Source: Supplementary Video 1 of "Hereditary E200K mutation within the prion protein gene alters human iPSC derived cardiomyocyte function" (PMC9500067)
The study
The authors differentiate human induced pluripotent stem cells into cardiomyocyte cultures and compare cells from a carrier of the PRNP E200K prion disease mutation, three control donors with no known disease mutation and a Down Syndrome donor, and also CRISPR-edited lines. They test electrical activity, cell health and mitochondrial function.

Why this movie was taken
It belongs to the first visual check of the differentiated cultures. From the file order it is probably one of the three control donor cultures (untreated); the file carries no label, so this and the exact donor line are not certain. Brightfield on an inverted microscope with a colour camera, one panel, no fluorescent marker. Cultures were generally examined at about 14 days of differentiation, but the age here is not stated. Frame interval and scale are not given; many frames in the file are duplicates.

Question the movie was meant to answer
What movement, if any, does the differentiated culture show, in which parts of the field, and with what timing?

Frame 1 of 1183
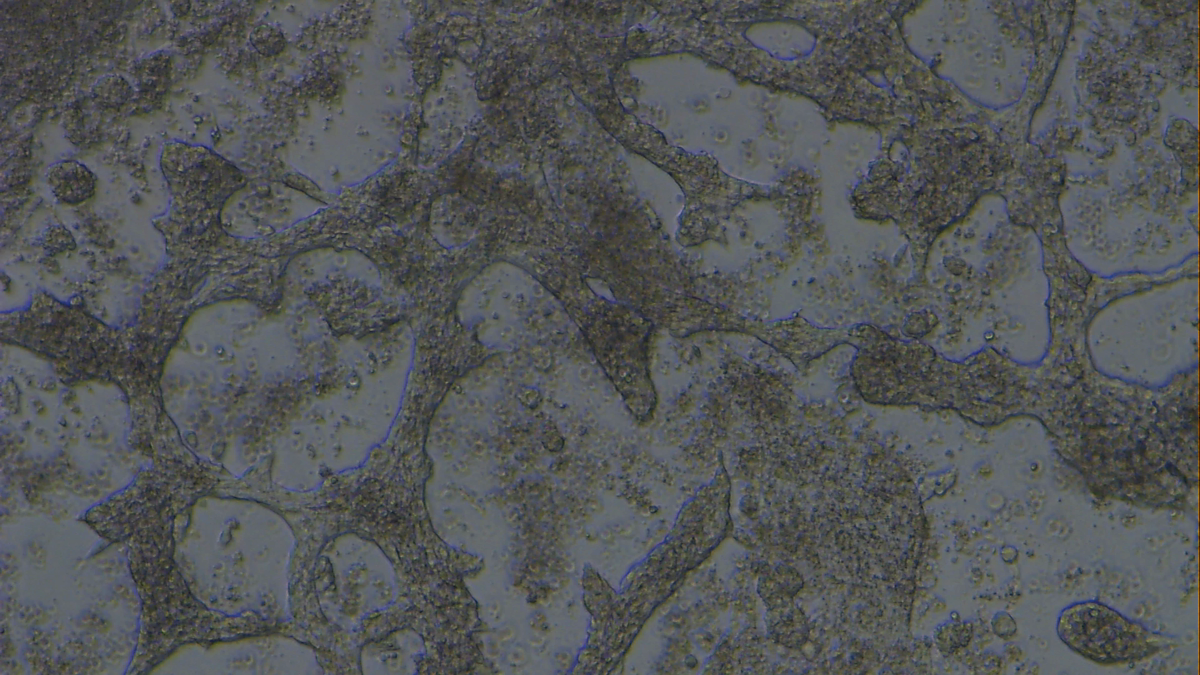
The differentiated cells have pulled together into a branching network of thick, multilayered cords that meet at denser nodes and enclose bare patches of dish. The smooth, concave borders of those gaps suggest the cords are under tension, probably because cells contract against their neighbours and a few adhesion points after an earlier, more continuous sheet retracted. Loose clumps and many small rounded cells or remnants lie in the gaps, probably dead or detached cells, which are common in cardiac differentiations from iPSCs.

In iPSC-derived cardiomyocytes generally, pacemaker-like activity triggers action potentials. Calcium enters through L-type channels and releases more from the sarcoplasmic reticulum, sarcomeres shorten, and the cells relax as SERCA and the sodium-calcium exchanger clear the calcium. Gap junctions pass the excitation on, so connected cords can beat together, while fibroblast-like cells, often present too, may only be dragged along.

The movie asks whether this network beats, where, and how regularly. Brightfield cannot identify cardiomyocytes here, and a single frame cannot tell rest from contraction, so this serves as the reference shape. Cords that shorten and return repeatedly would indicate beating; loose clumps that shift with them could simply be carried by the moving medium.

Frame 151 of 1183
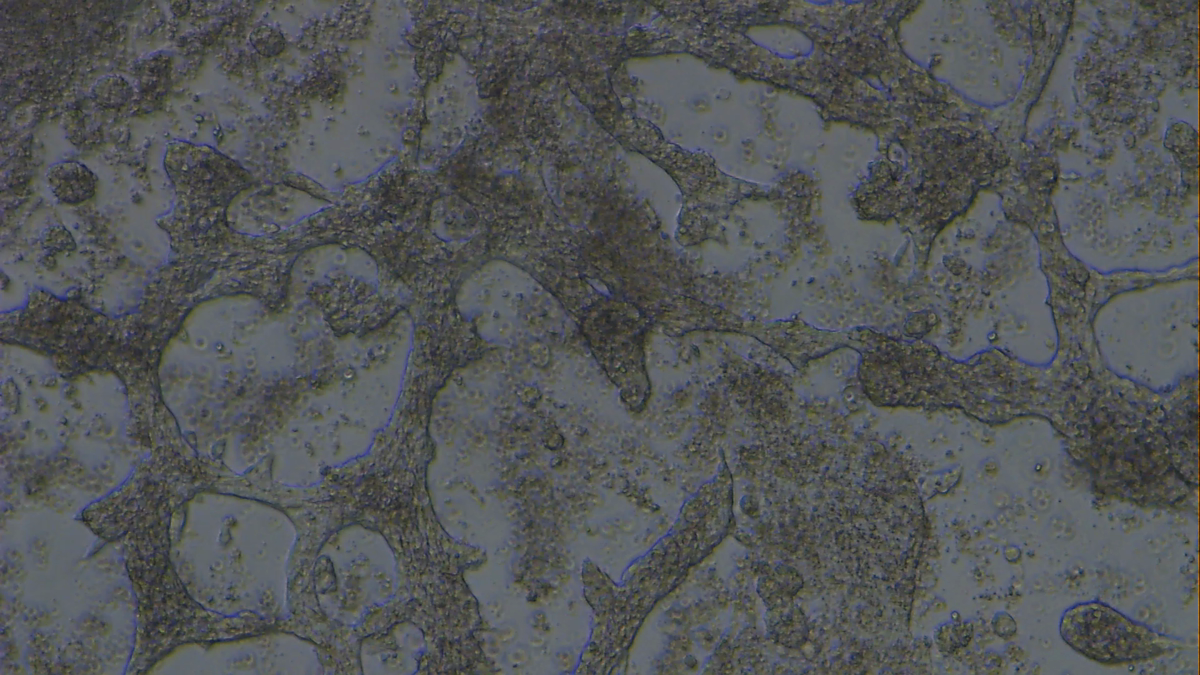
The cord network is beating: its cells shorten together and then relax. Frame 1 already caught the start of a contraction, with the left-hand cords and their junction displaced while the tongue and far side were still near rest. That beat lasts until about frame 51, a truly relaxed shape follows until about 113, and a second beat starts near 115. Now the central tongue is still fully drawn up and its node bunched into a rounder, denser mass, while the large left-hand gap has already reopened about halfway. The far-side node and thick cord are displaced outward, away from the centre. Much the same tongue shape appears around frames 26 and 126, with the longer shape between them, so the cords spring back rather than retracting permanently. Most debris and loose clumps in the gaps barely move, which argues against stage drift or flowing medium.

Movement of widely separated, connected cords within one beat suggests excitation spreading through gap junctions, although some segments may simply be pulled. The nodes that bunch most are probably rich in cardiomyocytes. The two beat onsets lie roughly 115 frames apart, too few to judge regularity.

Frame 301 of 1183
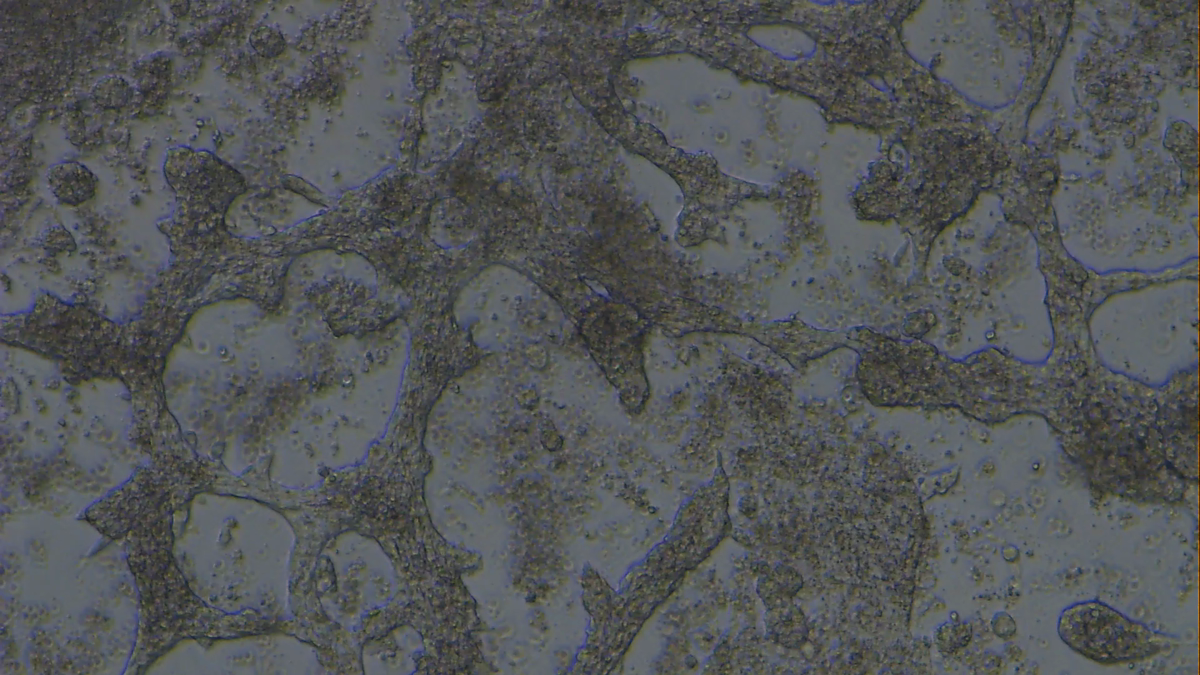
The network keeps cycling between contraction and recovery, but its regions are not always at the same stage of a beat. The central tongue relaxes and lengthens around frames 176 and 201, is drawn up at 226 and 251, lengthens again by 276 and is short once more now. The beats behind these shapes begin near frames 213 and 287, about 98 and 74 frames after the one before.

The central tongue is about as short now as in frame 151, yet the left-hand gap is narrower. Its upper clump rounds up and withdraws its tapered arm, and the cords on both sides of the large gap move inward. Frame 151 was late in its beat, with the left-hand cords already recoiling under a tongue that was still contracted; the current frame is early in its beat, with both contracted. The upright thin cord on the far side shifts toward the centre, while the thick far-side cord is moving outward.

This unevenness could reflect excitation reaching the regions at different times, or differences in how fast they contract and relax. Passive pulling may add to it. The field alone does not reveal a pacemaker.

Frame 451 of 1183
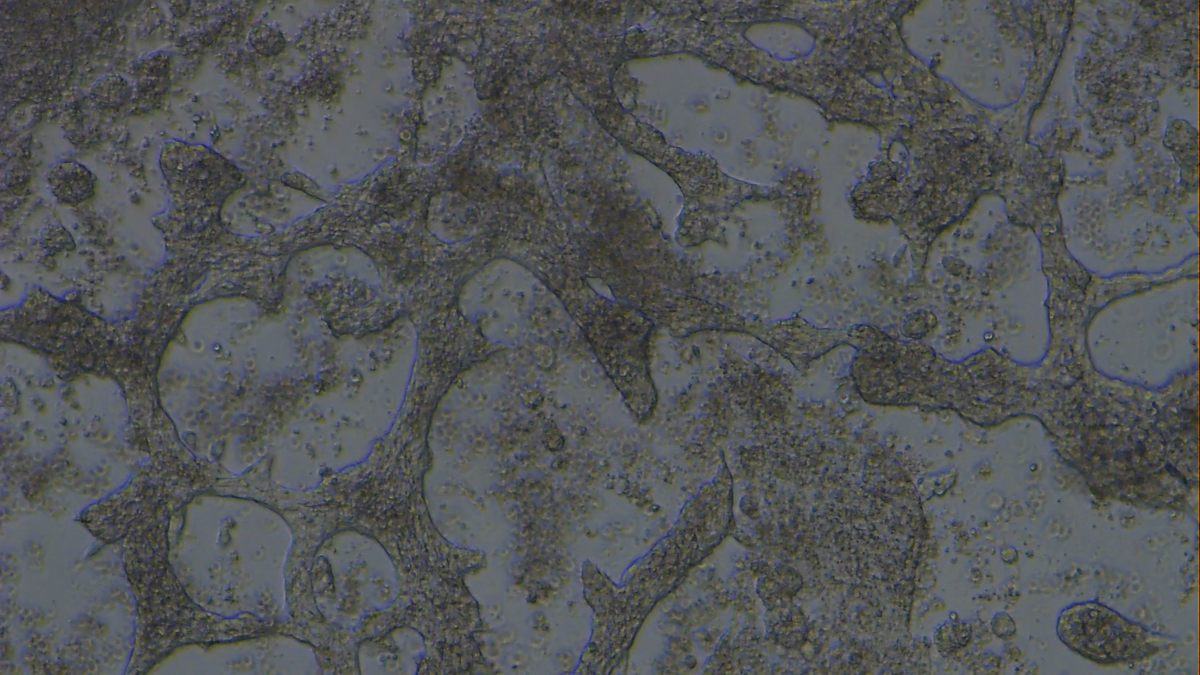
The network relaxes, contracts again and has relaxed once more by the current frame. The left-hand cords spread apart and reopen most of the large gap by frame 326 and all of it by 351, begin to close it at 376, hold it narrow at 401 at about its width in frame 301, then reopen it. The upper clump regains its angular, stretched outline, and the central tongue is longer and less bunched. This close return to the earlier resting shape fits active shortening followed by elastic recoil against the cords' attachments, probably as cytosolic calcium falls and crossbridges detach. Slow remodelling would not reverse this way.

At frame 326 the left-hand gap is about three-quarters reopened while the central tongue still looks bunched. That strengthens the case for regional timing differences, though either later activation or slower relaxation of the tongue could cause them. This beat starts near frame 375, about 88 frames after the one at 287, and no other beat falls in the interval. The isolated clumps away from the cords stay essentially still, but the tapered clump beyond the far-side cords shifts slightly outward with each beat, so thin attachments or local fluid movement probably carry it.

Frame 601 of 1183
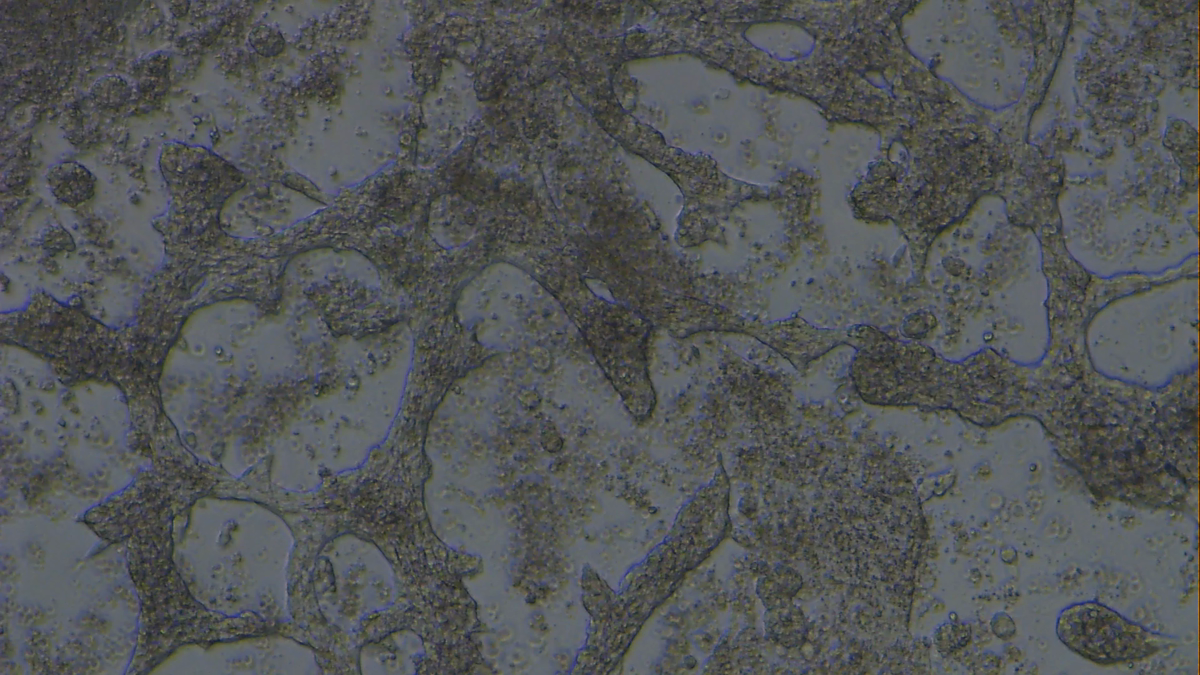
The network completes one full beat, then stays at rest through a long pause before the left-hand cords begin to draw in again. The beat starts near frame 459 and is as large as the earlier ones: at 476 the large left-hand gap is fully narrowed and the central tongue short with a rounded, dense node. By 501 the gap is about three-quarters reopened while the tongue is still partly bunched. From about 526 to 596 both regions hold their long, open shape, a diastolic pause with no small beat inside it, probably with low cytosolic calcium.

In the current frame the cords around the left-hand gaps have shifted inward while the tongue remains long, which starts the next beat about 142 frames after the last. Together with the tongue staying bunched when the left side was mostly open at 326 and 501, this fits the left-hand cords being activated first and the tongue later, as slow gap-junction conduction would produce. Slower relaxation in the tongue could contribute. The pacemaker remains unlocated. Intervals that were between about 74 and 98 frames have now stretched well beyond that, so the spontaneous rhythm is uneven.

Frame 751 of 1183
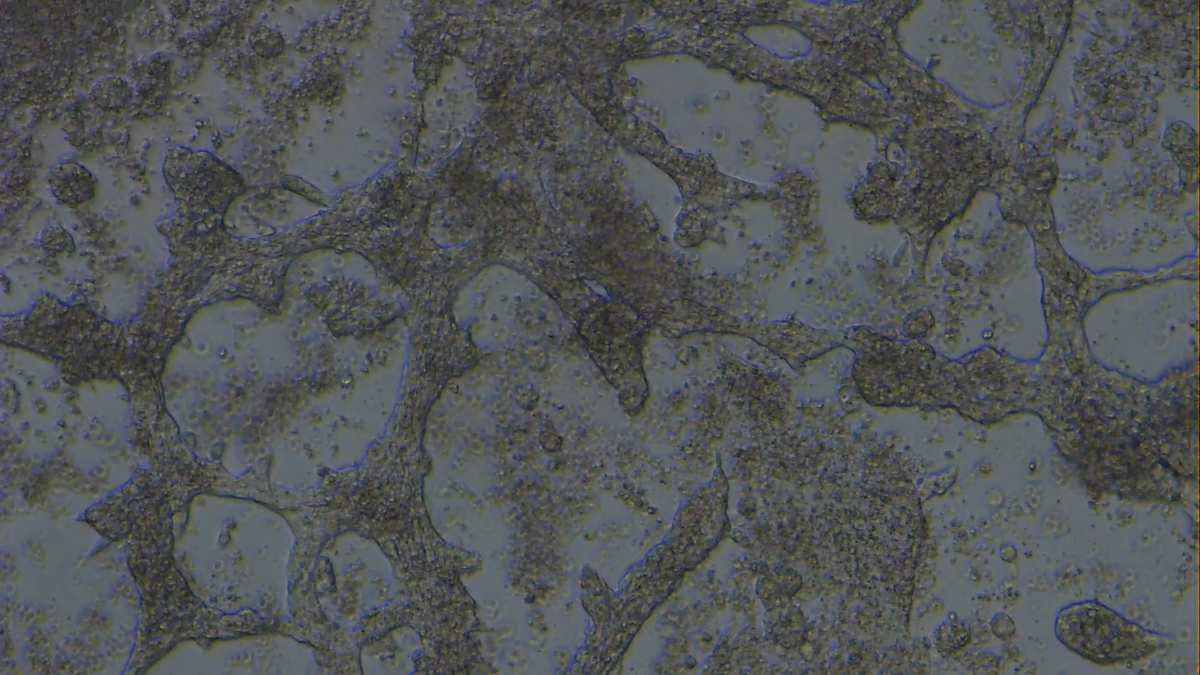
The network completes further contraction-relaxation cycles and is contracted again now. The inward draw of the left-hand cords at frame 601 starts a beat: the central tongue is short and bunched by 626 and both regions have lengthened by about 651. The next beat begins near 663, after the shortest rest so far, only about 14 frames, and the one after it near 739.

At 701 the tongue's node is still dense and round while the large left-hand gap is about two-thirds reopened, repeating the mismatch of frames 326 and 501. A recurring lag fits a stable activation route with the tongue late, slower calcium clearance and relaxation there, or both.

Now the upper-left clump is rounded, the tongue is drawn up and the far-side cords are pulled inward and upward, so contraction overlaps across the field. This inward pull is brief and precedes the outward position those cords hold at 626 and 701. The far side follows the left-hand cords by about 6 frames in the beat after the long pause, but by about 9 frames in the beat that begins near 663. Slower conduction through incompletely recovered tissue could explain that. Contractions in the left-hand cords and tongue stay nearly the same size from beat to beat, so this stretch shows no lasting loss of contraction.

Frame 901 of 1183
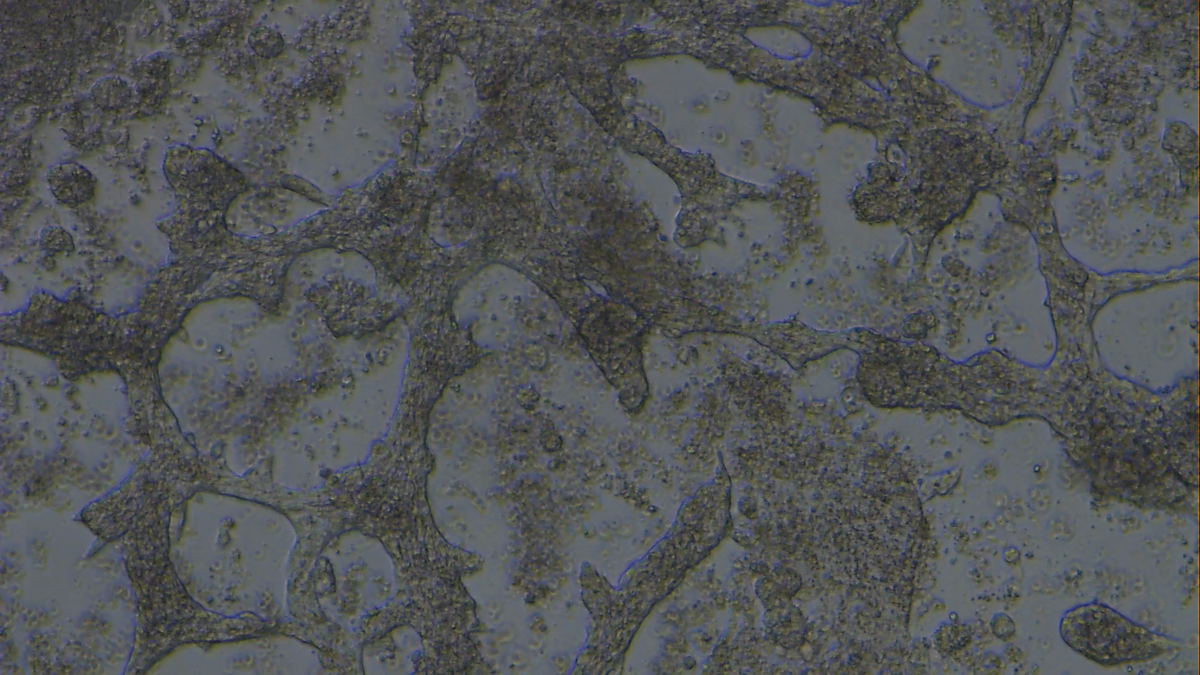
The network finishes the beat caught at frame 751, pauses from about 801 to 863, then contracts again near 865. The left-hand gap has reopened by about two-thirds by 776 while the tongue stays short and its node dense. Frames 876 and 901 repeat that order: both regions are contracted at 876, and by 901 the gap has half reopened while the tongue is still fully drawn up. Such consistency favours a fixed activation route or a lasting regional difference in calcium removal and relaxation.

The far-side thick cord is displaced outward at 776 and again at 901. This is its contracted-phase position, not recovery, because it lies well beyond where the cord sits during the 801–851 pause. Early in each of these beats the same cord is first tugged toward the centre, then reverses, so the far side is later than the tongue. Probably it is towed by the central network first and then pulled by tissue near or beyond its far end.

No beat hides within the 801–851 pause. The rest after the beat near 676 was much shorter, about 28 frames against 70. The beats so far last a fairly constant 48 to 56 frames, so the varying rests look like real unevenness, perhaps through an unstable pacemaker or failed conduction.

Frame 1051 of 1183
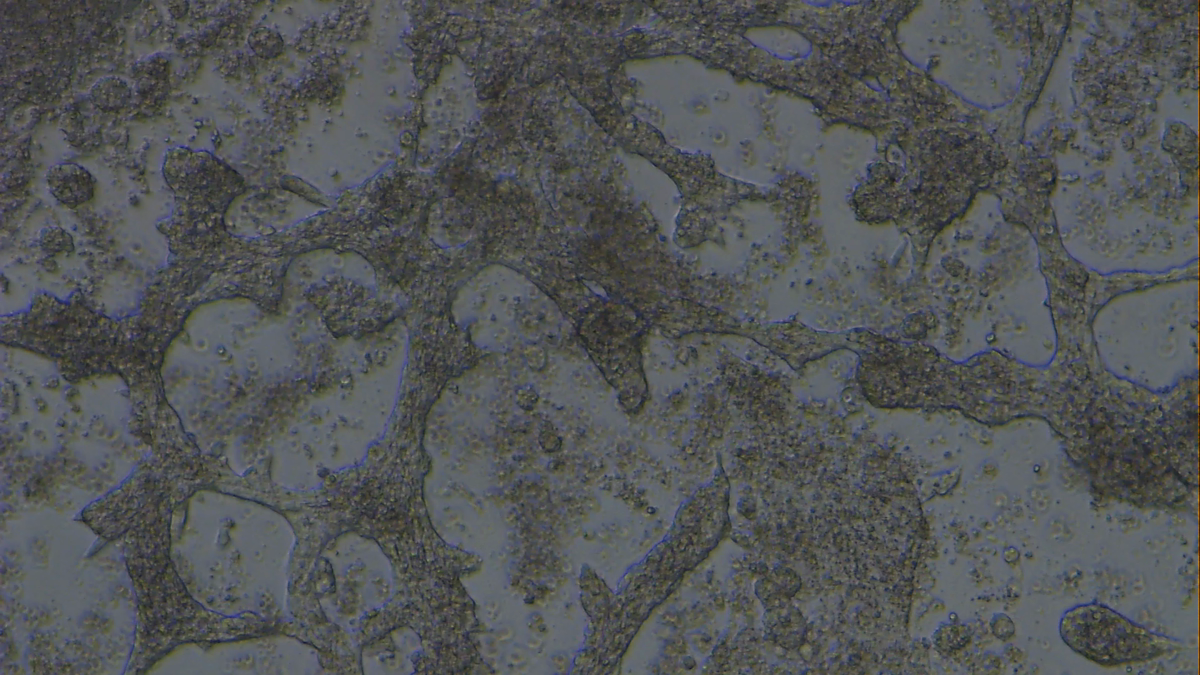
The network finishes the beat caught near frame 876, rests for its longest spell so far, then beats again and is fully contracted now. Both the left-hand cords and the central tongue have almost recovered by frame 926 and hold their open shape from 951 to about 1020, probably with cytosolic calcium low and crossbridges detached.

The new beat starts near 1023. At 1026 the large left-hand gap has already narrowed about halfway while the tongue remains long; now the gap is as narrow as in earlier beats, the tongue is drawn up with a dense node, and the far-side thick cord and tapered clump are held outward. This repeats the order of frames 601 and 626. It favours earlier activation of the left-hand cords rather than slow relaxation of the tongue alone, although contractions need not begin in the order of electrical excitation in such sheets [PMC7511828]. The left-hand cords have just started the upward slide that comes before their recoil.

The interval since the previous beat is about 158 frames, against 62 at its shortest, so the spontaneous rhythm is irregular, perhaps because of a variable pacemaker.

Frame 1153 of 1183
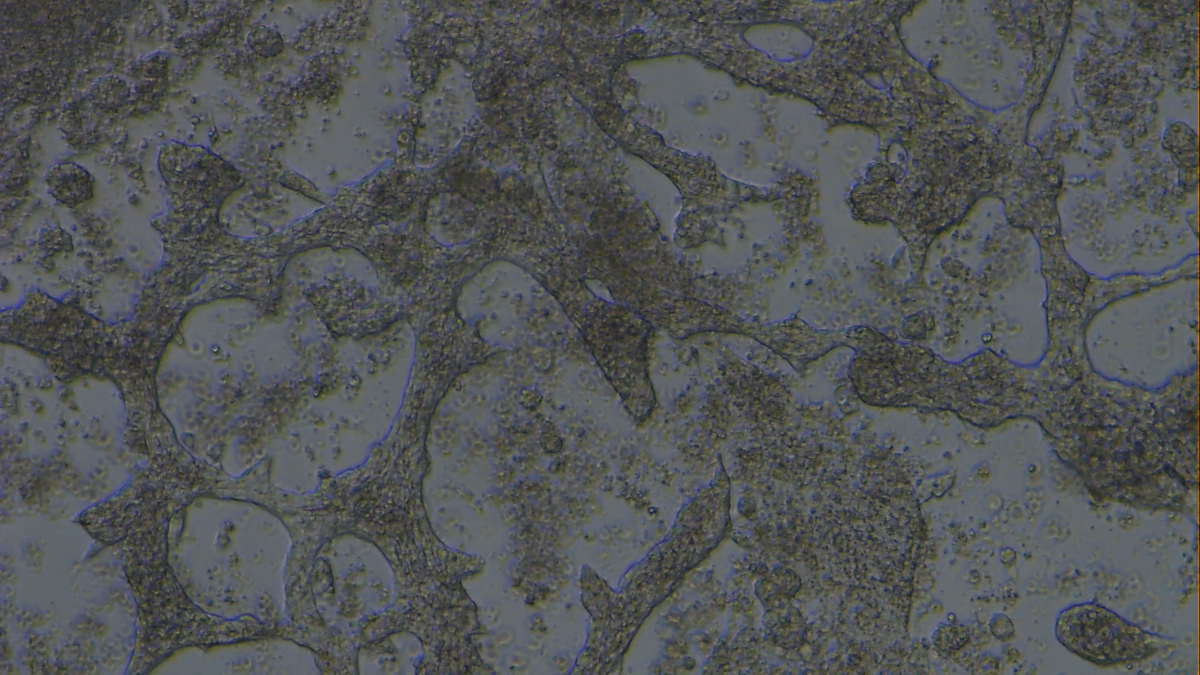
The network finishes relaxing and then rests until the very end of the interval. The large left-hand gap is about two-thirds reopened by frame 1068 while the central tongue's node is still well displaced, and both have nearly recovered by about 1085. The tongue again recovers after the left-hand cords, but the upper far-side cords are still near their full displacement at 1068, so they are at least as late. From about 1102 to 1149 all regions hold their open shape, probably with cytosolic calcium low and crossbridges detached. No beat occurs in this pause.

The far-side thick cord and tapered clump settle back toward the centre as the network relaxes. At frame 1051 they were therefore pulled outward, probably by contracting tissue beyond the view, since the thick cord moves outward along its whole length. Cords there are drawn inward or outward depending on which region dominates at that phase.

The latest intervals, about 126 and 158 frames, are longer than those near 676 and 751, which hints at slowing pacemaker activity, but these few could simply reflect an irregular rhythm. The repeated return to this resting shape shows reversible beating, not progressive contracture. In the current frame the oblique cord below the tongue has just begun to move, so the pause is ending.

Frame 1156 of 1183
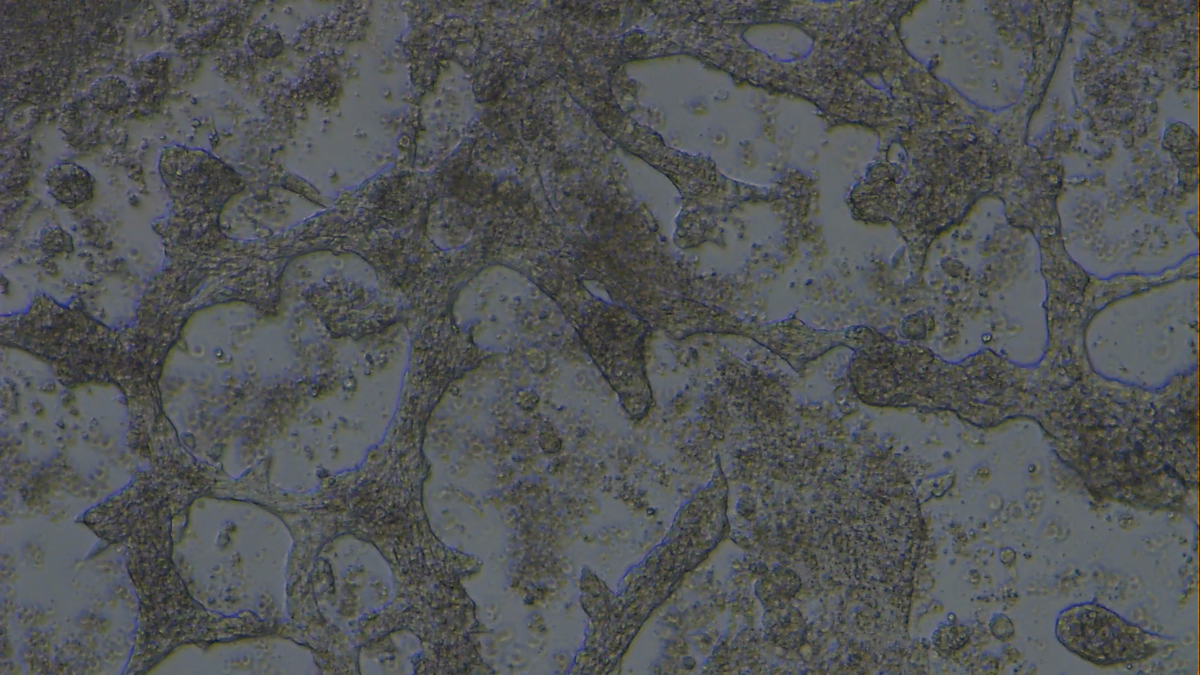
The pause ends and a new beat is spreading through the left-hand cords. The oblique cord below the tongue moved first, slightly ahead, as though drawn toward the lower edge of the view; the cells around the large gap now shorten too, drawing its two sides and upper rim inward, while the central tongue stays long and its node is not yet bunched. The inward shift builds in one direction and follows a sustained rest, so it is the start of a contraction and not the tail of an earlier one. Cytosolic calcium is probably rising and crossbridges engaging in this part of the network first.

The tongue shifts a little toward the contracting cords without clearly shortening, which suggests it is being towed before its own cells shorten. The far-side cords and tapered clump remain at rest. This is clear support for mechanical activation of the left and lower network before the tongue, making slow relaxation of the tongue an insufficient explanation for its lag. The earliest movement lies near the edge of the view, so excitation could well arrive from a pacemaker outside it, and slow gap-junction conduction or slower excitation-contraction coupling could each delay the tongue.

